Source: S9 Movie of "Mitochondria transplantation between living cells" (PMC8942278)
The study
The authors use FluidFM, a hollow atomic force microscope cantilever with a small aperture at its tip, to enter single living cultured cells and apply suction (negative pressure) to organelles or extract them, under live fluorescence imaging.

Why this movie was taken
It is one of a set of calcium-imaging movies of mitochondrial extraction, here with a mild, deliberate disturbance of the cell membrane: the probe is driven into the cell, then the optical table is gently flicked so the probe shifts slightly. Cells are human U2OS (named for these experiments, not in this caption). Left: mito-R-GECO1, a calcium sensor in the mitochondrial matrix (brighter when calcium rises). Middle: su9-BFP, a mitochondrial matrix label. Right: merge, sensor red, matrix label cyan. Magenta arrowheads mark the extraction site. Spinning disk confocal, 37 °C; 412 frames over about 192 s by the printed clock, about 0.47 s apart on average. Scale bar 10 µm. The times of the disturbance and of suction are not given.

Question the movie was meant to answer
Do mitochondrial matrix calcium and mitochondrial shape change during this manipulation, when and where, and how do any changes relate to each other?

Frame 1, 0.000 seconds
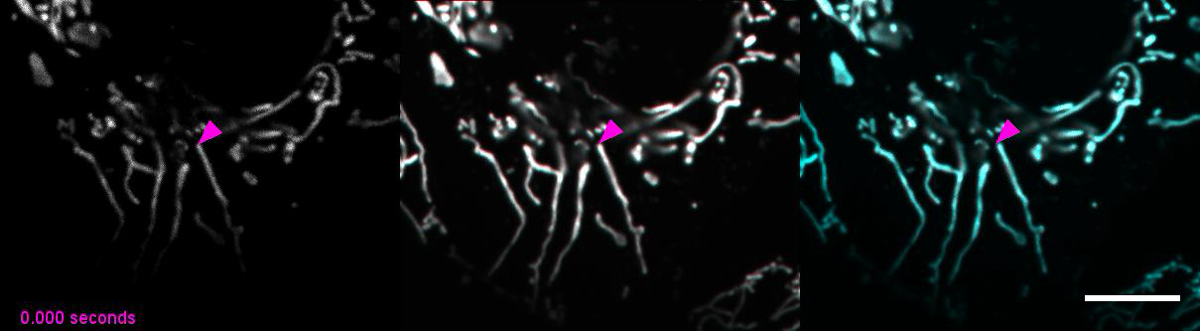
The mitochondria of this U2OS cell are at rest, with low matrix calcium and mostly tubular shape. Long, smooth su9-BFP-labelled tubules run outward from the region around the dark area that is probably the nucleus, and one ends at the marked extraction site. Shorter rods, small round profiles and a looped mitochondrion lie among them, so the population is already mixed before any visible response. Mito-R-GECO1 is dim but fairly even along the tubules, and the merge is dominated by the matrix label, with no calcium hotspot at the site. Mitochondria at the lower right, probably in a neighbouring cell, carry su9-BFP but almost no sensor signal, so they can report shape but hardly calcium.

In other work, such tubules are held along microtubules and remodelled by fusion and fission. Their polarised inner membrane draws calcium in through the uniporter when cytosolic calcium rises, by entry across the plasma membrane or release from the ER.

The probe, invisible here, will test this system by shifting slightly and disturbing the membrane, and by pulling on mitochondria. A leak should probably raise matrix calcium across many mitochondria, whereas pulling alone might deform only the held tubule. Comparing the timing of sensor rise and shape change can help separate these.

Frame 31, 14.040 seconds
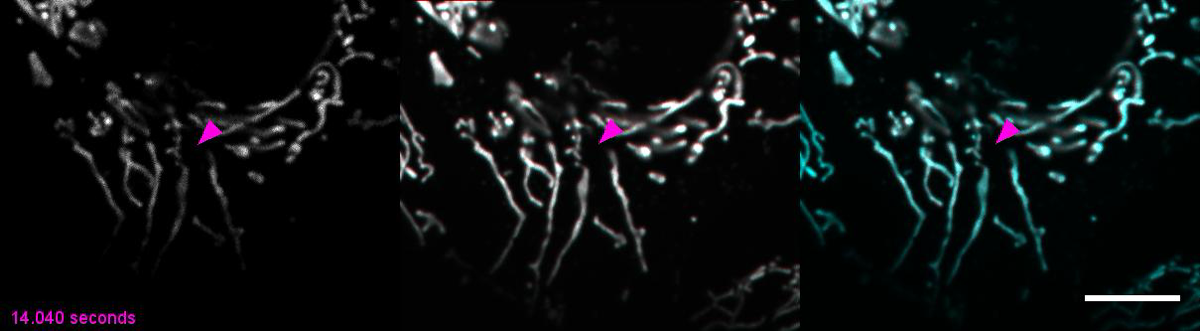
The cell's mitochondria are displaced locally, without a clear calcium response. For almost 12 seconds the network makes only small movements of its own: a short curved mitochondrion beside the site changes shape, and the middle tubule sends a thin process about 2 µm toward the small ring-ended mitochondrion between the tubules, then withdraws it completely by about 11 seconds. This resembles motor-driven tubulation and shows such activity at resting calcium. Then, between 11.7 and 14.0 seconds, the organelles at the arrowhead rearrange abruptly. The tubule that ended there loses its tip from the site, a gap free of mitochondria opens, a row of small beads appears next to it, and the ring-ended mitochondrion opens into a hook. Distal tubule segments and the looped mitochondrion largely keep their places.

Such a fast, local change is probably the probe pushing cytoplasm aside as it enters or shifts; motor transport would rarely move several mitochondria together like this. The beads may be a deformed or broken tubule, or mitochondria pushed into the focal plane. Mito-R-GECO1 stays dim and the matrix label still dominates the merge, so there is no sign yet of a calcium-admitting leak large enough to load the matrix.

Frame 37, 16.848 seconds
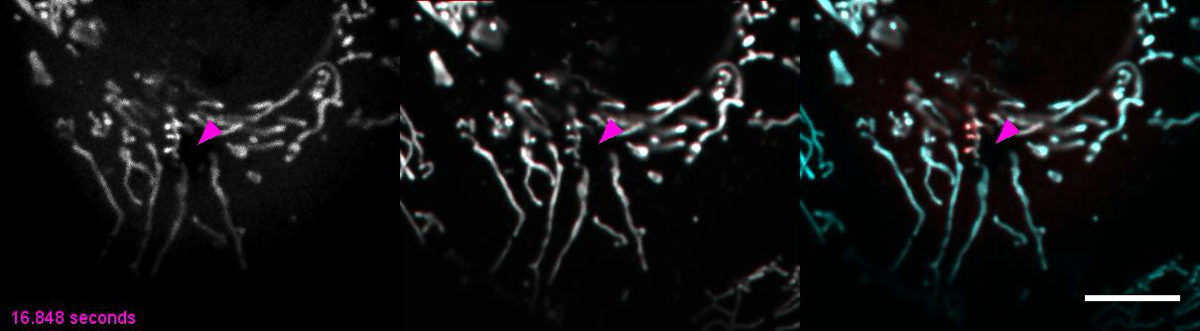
Calcium is now probably entering the cell at the probe, and the mitochondria beside it are loading first. Faint diffuse mito-R-GECO1 signal rises from about 15.0 seconds and soon spans the cell, including the nuclear region, while the site stays dark, probably where the probe excludes cytoplasm. This haze probably comes from a little mistargeted sensor reporting cytosolic and nuclear calcium, although out-of-focus mitochondria could contribute.

Over the next two seconds the row of beads next to the site brightens progressively, most strongly by 16.8 seconds. Their su9-BFP signal does not rise to match, so a focus shift is unlikely. More distant tubules change little and stay tubular. In other work, the uniporter's MICU gatekeepers hold it mostly shut until local calcium is high, which would explain selective loading near a membrane leak; ER release could add to it.

The beads were already present before this rise, so matrix calcium loading did not create their shape; mechanical deformation remains more likely.

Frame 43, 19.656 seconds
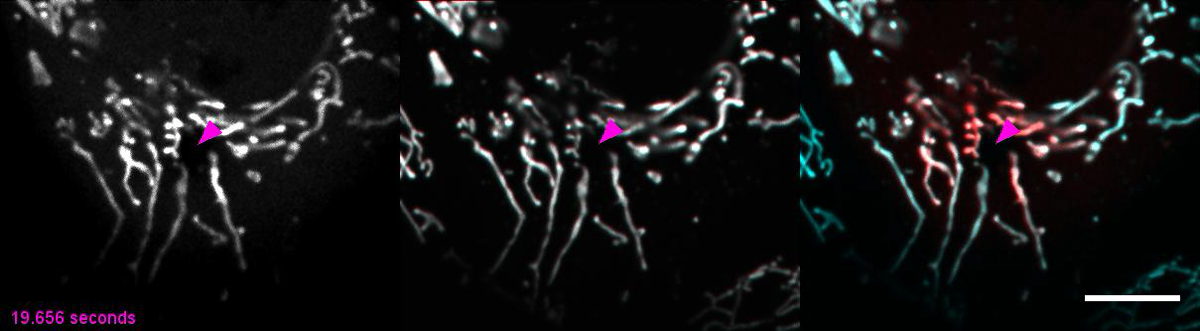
Matrix calcium loading now spreads outward from the probe site, one mitochondrion after another, while shape hardly changes. The beads, about 3 µm from the site, are half loaded by about 17.3 seconds; the near end of the tubule on the far side of the site follows at 18.3, the rods beyond the site at about 18.7 and the branched mitochondrion beyond the beads at about 19.2. Their su9-BFP does not rise in parallel, so the sensor is reporting calcium.

This order fits calcium spreading from a membrane leak at the probe, probably with uniporter gating setting each delay. Distance is not the whole explanation: the middle tubule, whose tip was displaced earlier, is only starting to brighten although it ends beside the site, and its near part lags its distal part. Slower uptake or a higher threshold there is possible, as is a transient loss of membrane potential after the mechanical insult. The loading tubule is brightest near the site and dimmer distally, suggesting local uptake with slow equilibration along the matrix.

Loaded mitochondria remain tubular or branched, so any calcium-driven rounding has not begun.

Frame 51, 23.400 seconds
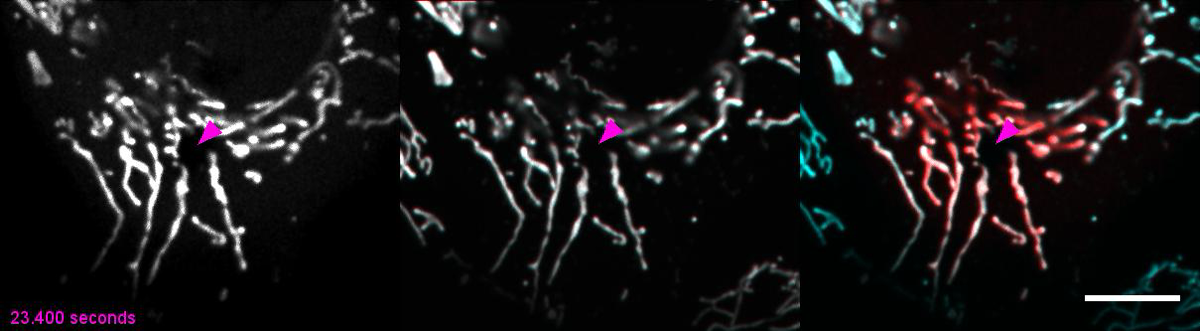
Matrix calcium loading now recruits mitochondria that lagged, and still runs ahead of any wholesale shape change. The middle tubule brightens in mito-R-GECO1 along much of its length, half loaded by about 21 seconds, some three seconds after the tubule on the far side of the site. It therefore carries working sensor and probably keeps enough membrane potential to take up calcium, so slower uptake or a higher threshold fits its delay best. The outer tubule on the bead side, the small rods and the distal parts of already loaded tubules follow, while the looped mitochondrion farther away remains mostly matrix-label dominated.

Through most of the interval su9-BFP shows no matching rise, so sustained calcium supply from the probe side probably keeps driving uptake. At the very end peripheral tubules sharpen in both channels, also in neighbouring cells, so that last step is partly a focus change. Near-site mitochondria look saturated, so their plateau cannot be judged. The thick stretches of the two tubules nearest the site were already present before calcium rose, so they are not evidence of calcium-driven swelling; the network remains tubular and unfragmented.

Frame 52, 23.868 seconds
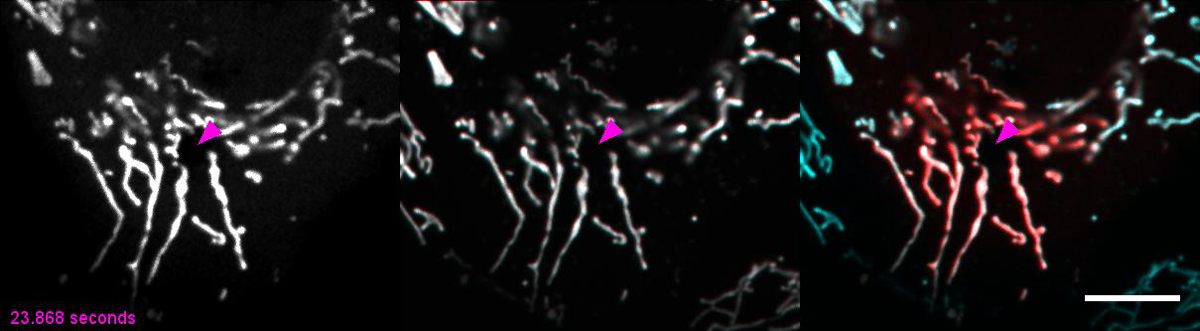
The cell's mitochondria remain calcium-loaded, but the abrupt change over this half second is mainly the whole field moving relative to the focal plane, not a new calcium wave. Peripheral tubules gain strength and sharpness in both mito-R-GECO1 and su9-BFP, while several perinuclear mitochondria blur in both. Mitochondria of the neighbouring cells, which carry no measurable sensor, sharpen at the same moment, so the shift is not confined to the punctured cell. A movement of the table or stage is a plausible cause, and it comes about eight seconds after calcium began to rise, so it did not start the calcium entry.

Some true uptake continues underneath: the lagging outer tubule and distant mitochondria were already climbing before the step and the ratio of sensor to label in them stays on that course. The uneven width of the two tubules nearest the site was present before loading and now simply shows more clearly. Both tubules stay continuous, with no clear fission, and the gap at the probe persists.

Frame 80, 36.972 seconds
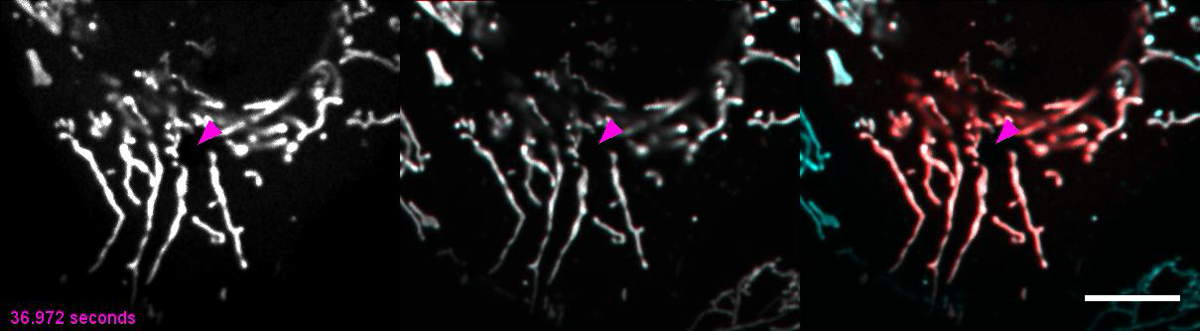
The cell's mitochondria keep taking up calcium, now as a slow recruitment of the distant population, and the network stays mostly tubular. Over about 13 seconds mito-R-GECO1 rises gradually in the perinuclear strands. The looped mitochondrion, about 15 µm from the site, is half loaded by about 28 seconds, and the branched mitochondria nearly 20 µm away only by about 35 to 37. Because su9-BFP does not rise in parallel, this is a sensor response. The diffuse signal over the nucleus has meanwhile fallen to roughly two thirds of its peak, so cytosolic calcium is probably already past its maximum while distant matrices are still filling.

Mitochondria also remain active. The tubule on the far side of the site sends out a thin process from about 28 seconds; it grows to nearly 3 µm by 33, at about half a micrometre per second, reaching close to the end of the small hooked mitochondrion, then shrinks to a round stub by 37. This resembles the process the middle tubule made before calcium rose. A compact rod unbends into a hook, and a distal mitochondrion extends a second side branch. The thick stretches near the site have not grown, so sustained loading has not caused general rounding.

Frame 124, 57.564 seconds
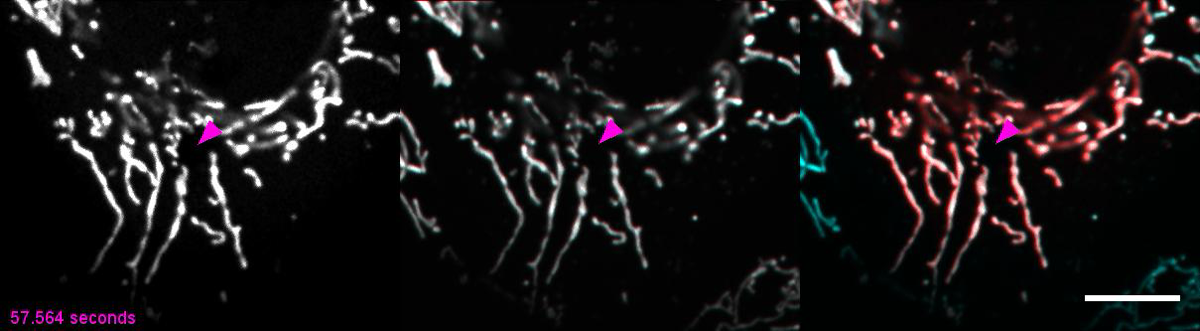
The cell's cytosol is probably clearing its calcium while the most distant mitochondria are still filling. The branched mitochondria beyond the looped one and other distant ones brighten gradually in mito-R-GECO1 without a matching su9-BFP rise, so the gradient from the probe flattens. Over the same period the diffuse signal over the nucleus falls to about a third of its peak. Bleaching alone cannot explain that, because distant mitochondria carrying the same sensor are still gaining signal; the membrane has probably resealed, with pumps removing the calcium. Thick near-site mitochondria stay saturated, but thin peripheral ones, such as the hooked mitochondrion and the distal part of the tubule on the far side of the site, already begin to lose sensor signal relative to su9-BFP, probably early efflux.

Mitochondria remain mobile. The side stub on the tubule at the far side of the site extends again from about 46 seconds, this time toward the middle tubule, is longest at about 51, then retracts. In other cells KIF5B drives such rapid extension and retraction along microtubules (PMC7478960), so high calcium has probably not arrested motors here. The middle tubule's thick stretch becomes lumpier with a narrow waist, yet no tubule clearly divides and general rounding is still absent.

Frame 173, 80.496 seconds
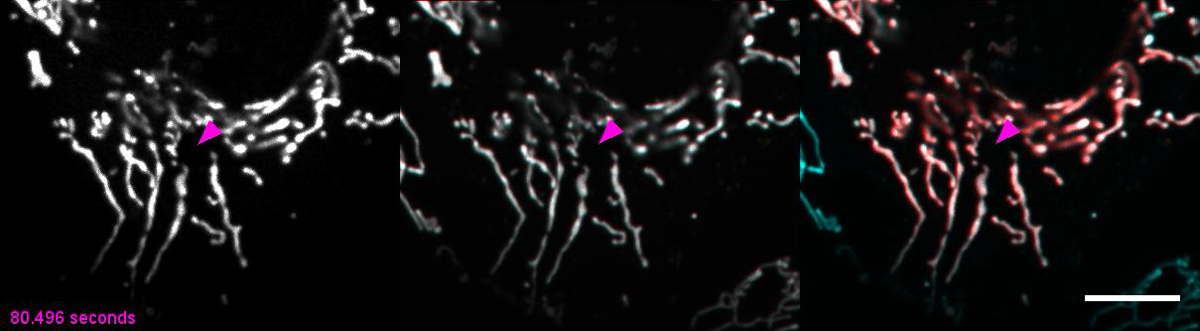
The cell's mitochondria divide into two calcium behaviours, and neither a new wave nor collapse into fragments follows. Peripheral tubules and the hooked mitochondrion steadily lose mito-R-GECO1 relative to su9-BFP, whereas the looped and distant branched mitochondria hold a plateau. Because all share the same illumination, this difference points to matrix calcium leaving the early-loaded peripheral mitochondria rather than to bleaching alone. The diffuse nuclear signal drops further, to little more than a tenth of its peak, so cytosolic calcium is probably close to rest and efflux can outpace uptake. The middle tubule's thick stretch, previously saturated, now shows grey levels in the sensor channel, consistent with this.

The tubule on the far side of the site sends out its thin side process a third time. It lengthens toward the middle tubule from about 60 seconds, is longest, a little over 3 µm, at 62 to 64, then shortens by 69 and is a bent stub by 73, without visible contact. Its repetition, in two different directions so far, strengthens the case for microtubule-based pulling and argues against passive displacement by the probe.

The middle tubule's lumps do not progress to division. The gap at the site and the neighbouring beads persist, so the local mechanical deformation has not reversed.

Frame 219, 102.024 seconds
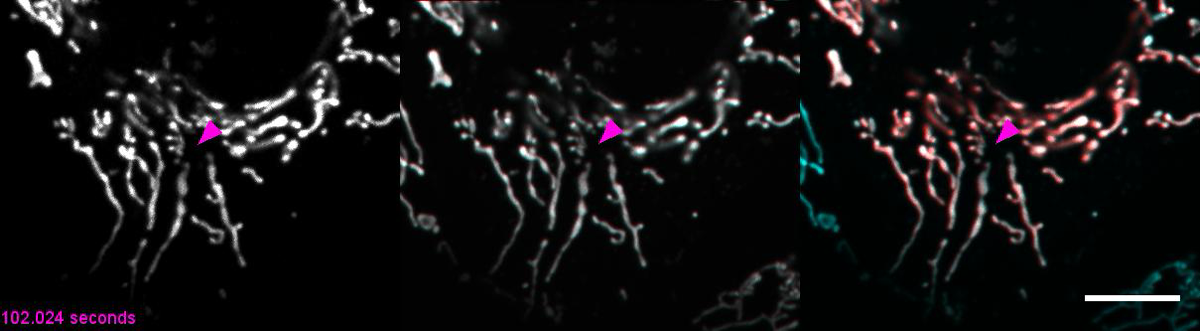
The peripheral mitochondria continue to unload calcium, and one of them divides or comes very close to it. Mito-R-GECO1 keeps weakening along the tubules running away from the site relative to su9-BFP, and the perinuclear group follows more slowly. The diffuse nuclear signal reaches its floor by about 100 seconds, so the first cytosolic calcium load has probably been cleared; matrix calcium could be leaving through the sodium/calcium exchanger NCLX, with bleaching contributing.

The long tubule on the bead side, already narrow at one point, breaks there at about 84 to 85 seconds, and its two ends then draw apart by more than a micrometre. The separation makes fission more likely than a segment leaving focus, conceivably Drp1-driven. It occurs over a minute after loading and away from the site, so a calcium link is only suggestive.

Between about 100.5 and 102 seconds, the beads beside the site shift into a comb-like row, the nearest tubule ends dim and perinuclear strands sharpen. Unlike the step at 23 seconds, this one barely affects the neighbouring cells, so it is probably a mechanical change in this cell, such as probe movement, rather than a whole-field focus shift. No new calcium wave accompanies it and general rounding remains absent.

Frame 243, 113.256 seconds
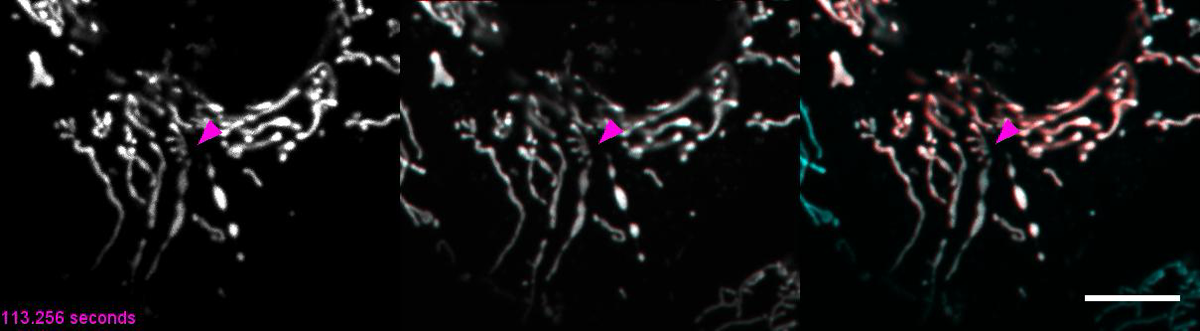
The tubule on the far side of the site collapses into pearls, the sharpest single-mitochondrion shape change so far, starting within about two seconds of the local mechanical shift around the site. It is continuous at 102 seconds and already uneven by 103.5 to 103.9. By 105.8 its matrix has gathered into an elongated swelling and distal beads, with narrow or dark stretches between. The side stub is absorbed by 107.6, the beads compact by about 109.5, and then the chain stays put along the old path. The middle tubule is affected more mildly: its lumps merge into a long spindle by about 109 seconds without breaking. The hooked mitochondrion stays slender while its end closes toward a ring.

Su9-BFP and mito-R-GECO1 brighten together in the beads, so pooled matrix explains this, and the diffuse nuclear signal stays at its floor, giving no sign of new calcium entry. Loading came over 80 seconds earlier and has been easing, so calcium alone is a poor explanation. Tension from the probe is a better guess: in a companion movie with EGTA, a tubule at the probe pearls within about four seconds without a cell-wide sensor rise. Thin necks may still join the pearls, so fission is unproven.

Other peripheral tubules keep dimming in the sensor, consistent with unloading or bleaching.

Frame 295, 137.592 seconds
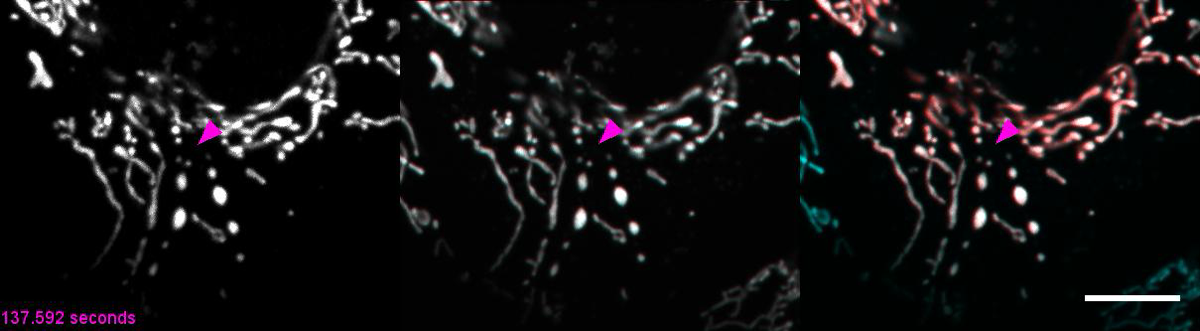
The middle tubule now pearls too, and a second, smaller calcium rise passes through the cell at almost the same moment. The comb-like row beside the site breaks first, at about 114 seconds, and rounds into a few beads over the next ten or so. From about 116.5 seconds diffuse mito-R-GECO1 returns over the nucleus, peaking near 123 to 126 seconds at roughly a seventh of its first height and nearly gone by 137. The middle tubule's swellings contract abruptly between about 116.5 and 119 seconds and are compact beads by 121, while its distal tail breaks into small spots. The beads then hold their places, and the first chain's largest pearl becomes rounder.

Su9-BFP and mito-R-GECO1 concentrate together in the new beads, but the looped and distant branched mitochondria, which do not change shape, gain sensor signal over the next 10 to 15 seconds without a su9-BFP rise, so some calcium did re-enter matrices. A renewed disturbance of the membrane at the probe could cause both the leak and the collapse. The two begin within about a second of each other, so their order does not show which drives which, and the first tubule pearled without a detectable rise. Restriction of pearling to mitochondria beside the probe still favours local tension or damage over a cell-wide calcium trigger; the beads do not travel toward the site, and fission remains unproven.

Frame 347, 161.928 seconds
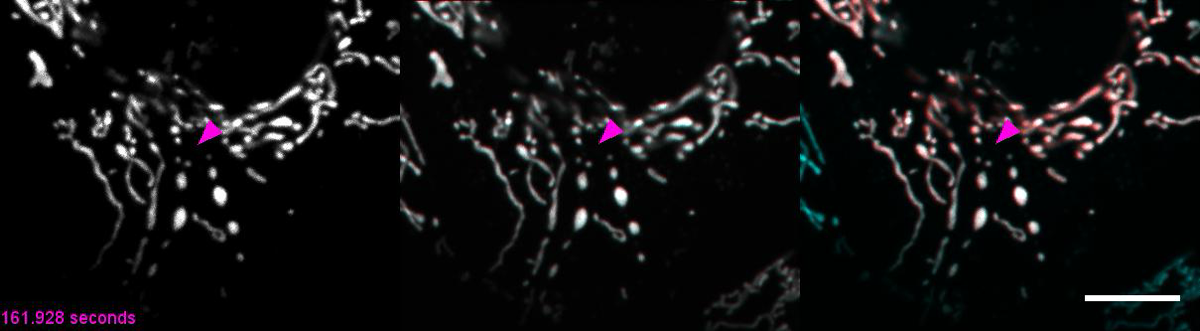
The cell's mitochondria hold the arrangement they had reached, with pearls neither recovering nor spreading. Over 24 seconds the two chains beside the probe stay in place, their large beads neither lengthening into tubules nor fusing visibly, while the outer bead-side tubules and perinuclear network remain tubular. A short rod near the site briefly compacts and lengthens again, so some local motion persists. In other work, pearling is often reversible (PMC13627768); its persistence here could reflect severed necks or lost cytoskeletal support. The dark stretches do not prove severing: in a companion movie of pulled tubules, outer-membrane label still runs between separated matrix pearls. No mitochondrion moves into the probe, so there is no visible extraction.

The last of the second diffuse rise over the nucleus is gone by about 145 seconds, so cytosolic calcium has probably been cleared again. Mito-R-GECO1 then declines slowly, also in the perinuclear strands and distant mitochondria, which turn paler in the merge while su9-BFP holds up better. This fits gradual calcium efflux after the leak seals, but sensor bleaching would look much the same. Shape stays fixed as the signal falls, so pearling, whatever caused it, does not reverse along with this slow decline.

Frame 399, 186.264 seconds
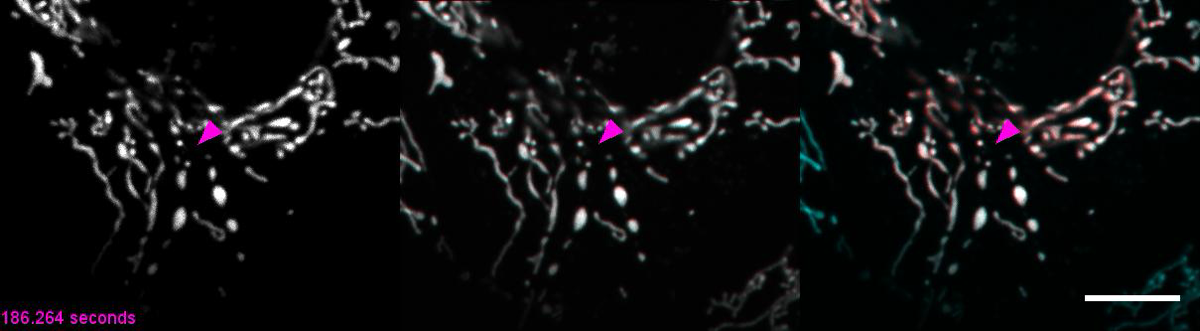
The cell's mitochondria stay in their late state, with calcium load slowly easing and the local shape damage unrepaired. Over 24 seconds the pearls of both chains keep their positions and rounded forms, with no visible re-extension, fusion or movement into the probe. The hooked mitochondrion between them stays slender and keeps its ring-like end, so close neighbours of the pearls still differ in fate. The outer bead-side tubules remain long, but where the branched mitochondrion lies against the inner one, a stretch thins from about 176 seconds and a short piece lies beside it, which may be local remodelling. In the perinuclear group, a small round profile and a branched mitochondrion gradually rearrange beside a rod, which looks like ordinary motility or slight focus drift.

Mito-R-GECO1 fades a little further and remains relatively strong around the nucleus, with no further diffuse rise. Slow efflux fits, but bleaching cannot be excluded.

Overall, the large calcium load spread within seconds to about a minute, whereas the first tubule pearled about 90 seconds after it began, with no detectable new rise, and the second about 13 seconds later, together with a small one. Both lay beside the probe. High matrix calcium therefore was not sufficient for shape collapse here; it may have sensitised mitochondria to a local mechanical insult.

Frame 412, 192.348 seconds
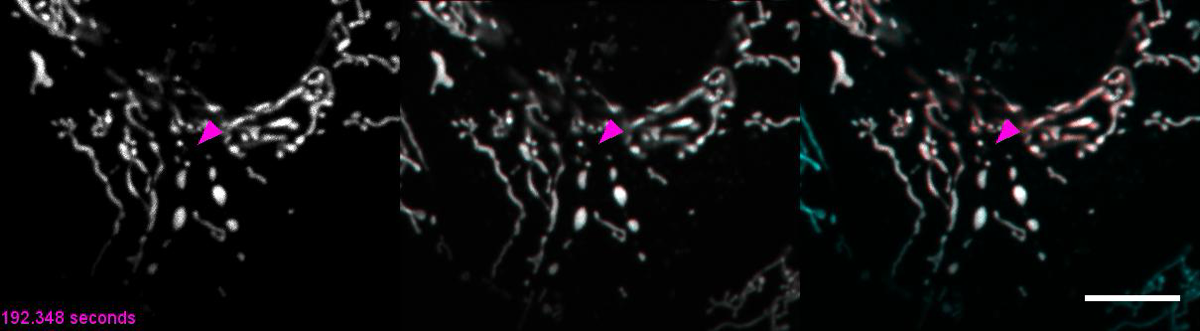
The cell's mitochondria end the recording in the same state, still calcium-loaded and with the shape damage confined to the probe region. Over these six seconds the pearls of both chains neither lengthen, fuse nor move toward the site, and the perinuclear strands and outer bead-side tubules stay tubular. Only small motions continue: the short isolated rod between the pearls and the perinuclear group kinks at one end from about 190.5 seconds. This is probably ordinary motor or cytoskeletal activity, suggesting that the cytoplasm near the probe is still active.

Mito-R-GECO1 shows no new rise and no clear further fall over so short an interval. It remains well above its level at the start, so recovery is incomplete at best, even with slow efflux or bleaching. The pearls have now lasted over a minute without visible repair, but whether they are separate mitochondria or still joined by thin necks remains unresolved.

